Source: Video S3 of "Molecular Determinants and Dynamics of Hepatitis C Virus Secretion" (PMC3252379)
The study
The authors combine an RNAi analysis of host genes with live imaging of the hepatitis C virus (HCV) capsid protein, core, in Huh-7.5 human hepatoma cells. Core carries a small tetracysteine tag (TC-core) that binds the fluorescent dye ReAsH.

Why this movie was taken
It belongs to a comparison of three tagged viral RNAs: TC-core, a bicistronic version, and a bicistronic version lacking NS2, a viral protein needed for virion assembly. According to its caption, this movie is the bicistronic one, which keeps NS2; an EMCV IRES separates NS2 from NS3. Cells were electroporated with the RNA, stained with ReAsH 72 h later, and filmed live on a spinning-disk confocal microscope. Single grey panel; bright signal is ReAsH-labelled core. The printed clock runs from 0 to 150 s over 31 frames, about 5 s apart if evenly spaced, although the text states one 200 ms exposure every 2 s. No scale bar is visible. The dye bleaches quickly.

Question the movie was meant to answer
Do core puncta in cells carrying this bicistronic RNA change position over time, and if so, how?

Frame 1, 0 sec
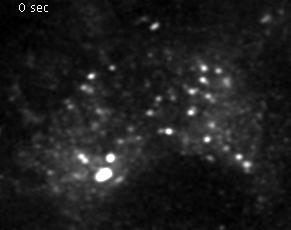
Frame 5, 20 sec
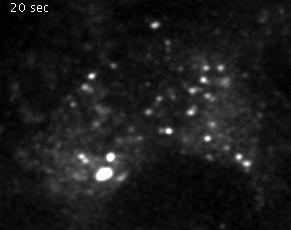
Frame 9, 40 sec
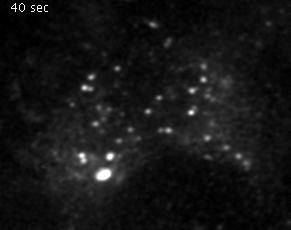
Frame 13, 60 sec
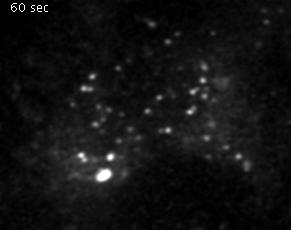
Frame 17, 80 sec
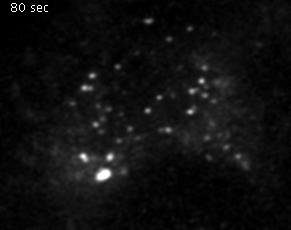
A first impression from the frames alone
Two core puncta seem to move out together, pause as a rotating rod, then split when only one runs on. Frames show one dim spot at 10 s that is two by 15 s. Both shift outward by about 20-30 s, then close into a short turning rod that stalls. Between about 55 and 65 s one partner runs away on a new, more sideways heading and parks by about 70-80 s, while the other barely moves. From other work, separate core puncta can travel on microtubules. Inference: two carriers shared a track or tether, or one carrier divided at a pause site such as a microtubule crossing, and only one re-engaged a motor. Tandem movement, pause, turn and split is more specific than an ordinary run and could reflect sorting of core between mobile and parked pools. Identities at 10-20 s are uncertain at 5 s sampling.

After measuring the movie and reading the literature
Two virus-protein spots travel together, then part
In one cell, two faint spots of hepatitis C core protein moved outward near each other, stalled side by side for about 25 seconds, and then one ran off while the other crept on; this was seen once and could be two ordinary carriers that happened to share a route.

The tests that would settle the mechanism cannot be run: this movie has no microtubule or membrane label, no depth and only 5 s sampling. The chance test did not favour a linked pair. What follows rests on 1 pair in 1 cell.

HCV core puncta move in fits and starts. Here two of them travel outward near each other, stall, and part. Fits follow both through frames 4 to 18. From 15 to 35 s they move 5.9 and 9.5 px on similar headings, 4.5-7.5 px apart. From 30 to 55 s the midpoint hardly moves. Then the upper one runs about 20 px in 15 s, more sideways, and parks for the rest of the movie. Drift is under 1 px and neither spot is saturated.

Three details of the first reading change. The pair does not begin as one spot: two faint spots are present at 0 and 5 s, and local light nearly doubles by 10 s, so something came into focus or arrived. The axis turns on the way in and only wobbles during the stall. The partner left behind creeps about 6 px outward.

The favoured explanation is two carriers that use the same or neighbouring route, stall and restart independently. They were distinct before moving and stayed resolved. During travel their steps show no coupling beyond the shared heading. Evidence the other way: the 10 s spot carries the summed light of the later two, as a division would give, and stall steps are correlated, though over only four steps. Coincidence is a live rival: displaced tracks give such an event at P=0.09, and 0.10-0.16 without the uncertain first three frames, where the shared travel shrinks to 5.4 px against a 5 px threshold.

There is no clean repeat in the 4 other movies analysed. The delta-NS2 movie gave 0 co-moving pairs and nocodazole 1 marginal pair, but little moves there anyway; hits in the TC-core movies failed by eye.

The paper describes runs, pauses and reversals on microtubules, and Fig 5A shows one of two neighbours running off, without shared travel first. Core puncta on microtubules were also reported independently, and pausing and track switching at crossings are known for endolysosomes. What is left as new is one example of neighbours moving and stalling together before parting; crossing, tether, division and sorting are untested.

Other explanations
1) Independent passage: no shared track at all, or identity mix-up at 10-15 s with one spot coming into focus. About 17%. For: flux nearly doubles 5 to 10 s; chance P 0.09-0.16; no step coupling in travel. Against: both are continuously resolved, with one heading over frames 4-8 and a common stall.
2) One carrier or double-lobed compartment divides. About 13%. For: round 10 s spot with the summed flux; similar spacing and a common turn. Against: two spots precede it; no bridge resolved; conservation untestable.
3) Two carriers tethered, or both on one unlabelled compartment, then released. About 10%. For: spacing 4.5-7.5 px over 40 s, common turn, correlated stall steps. Against: spacing not rigid; no coupling in travel.
Drift, saturation and repeated frames do not explain the parting.

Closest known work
Nearest: PMC3252379 (source, opened): same puncta, stop-and-go runs, and in Fig 5A one of two neighbours leaving. What is left as new is only that, in 1 pair, the two moved and stalled near each other first. PMC3197604 (opened passages): HCV core puncta traffic on microtubules, nocodazole-sensitive; 20-90 s frames; no pair parting in passages read. PMC5482975 (opened passages): endolysosomes pause at microtubule intersections, pass, reverse or switch tracks, and are obstructed by other vesicles; pauses average 6 s versus about 25 s here; not viral core. PMC4021352 (opened passages): opposing motors shape ER-to-Golgi carriers; tension aids scission in endosomes (division rival). PMC5665954 and PMC6890474: search results only, not opened (vesicle fission; tethered hitchhiking).

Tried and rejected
Drift, bleaching, saturation, repeated frames as the cause. One-spot rod in the stall (two-spot fit preferred in every frame). Rotation while stalled (46-59 degrees only). Flux conservation as a fission test (focus changes dominate). A first tracker with a 9 px step limit missed the parting; the limit was raised to 11 px for this movie after seeing that, while the other movies used 7-9 px, which makes the comparison less even. Step-coupling test: nil in travel, positive in the stall, 4 steps each. Shuffled tracks: P=0.09 (10-25 px shifts); without frames 1-3, P=0.10 (10-25 px) and 0.16 (5-15 px), and the tandem length falls from 12.4 to 5.4 px, just above the 5 px threshold. Of 15 movers over 8 px, 4 begin with a neighbour within 9 px, so near neighbours are common. Automated hits in S1 and S2 failed by eye. The top-left body stays elongated and reorients too, so turning rods are not peculiar to this pair.

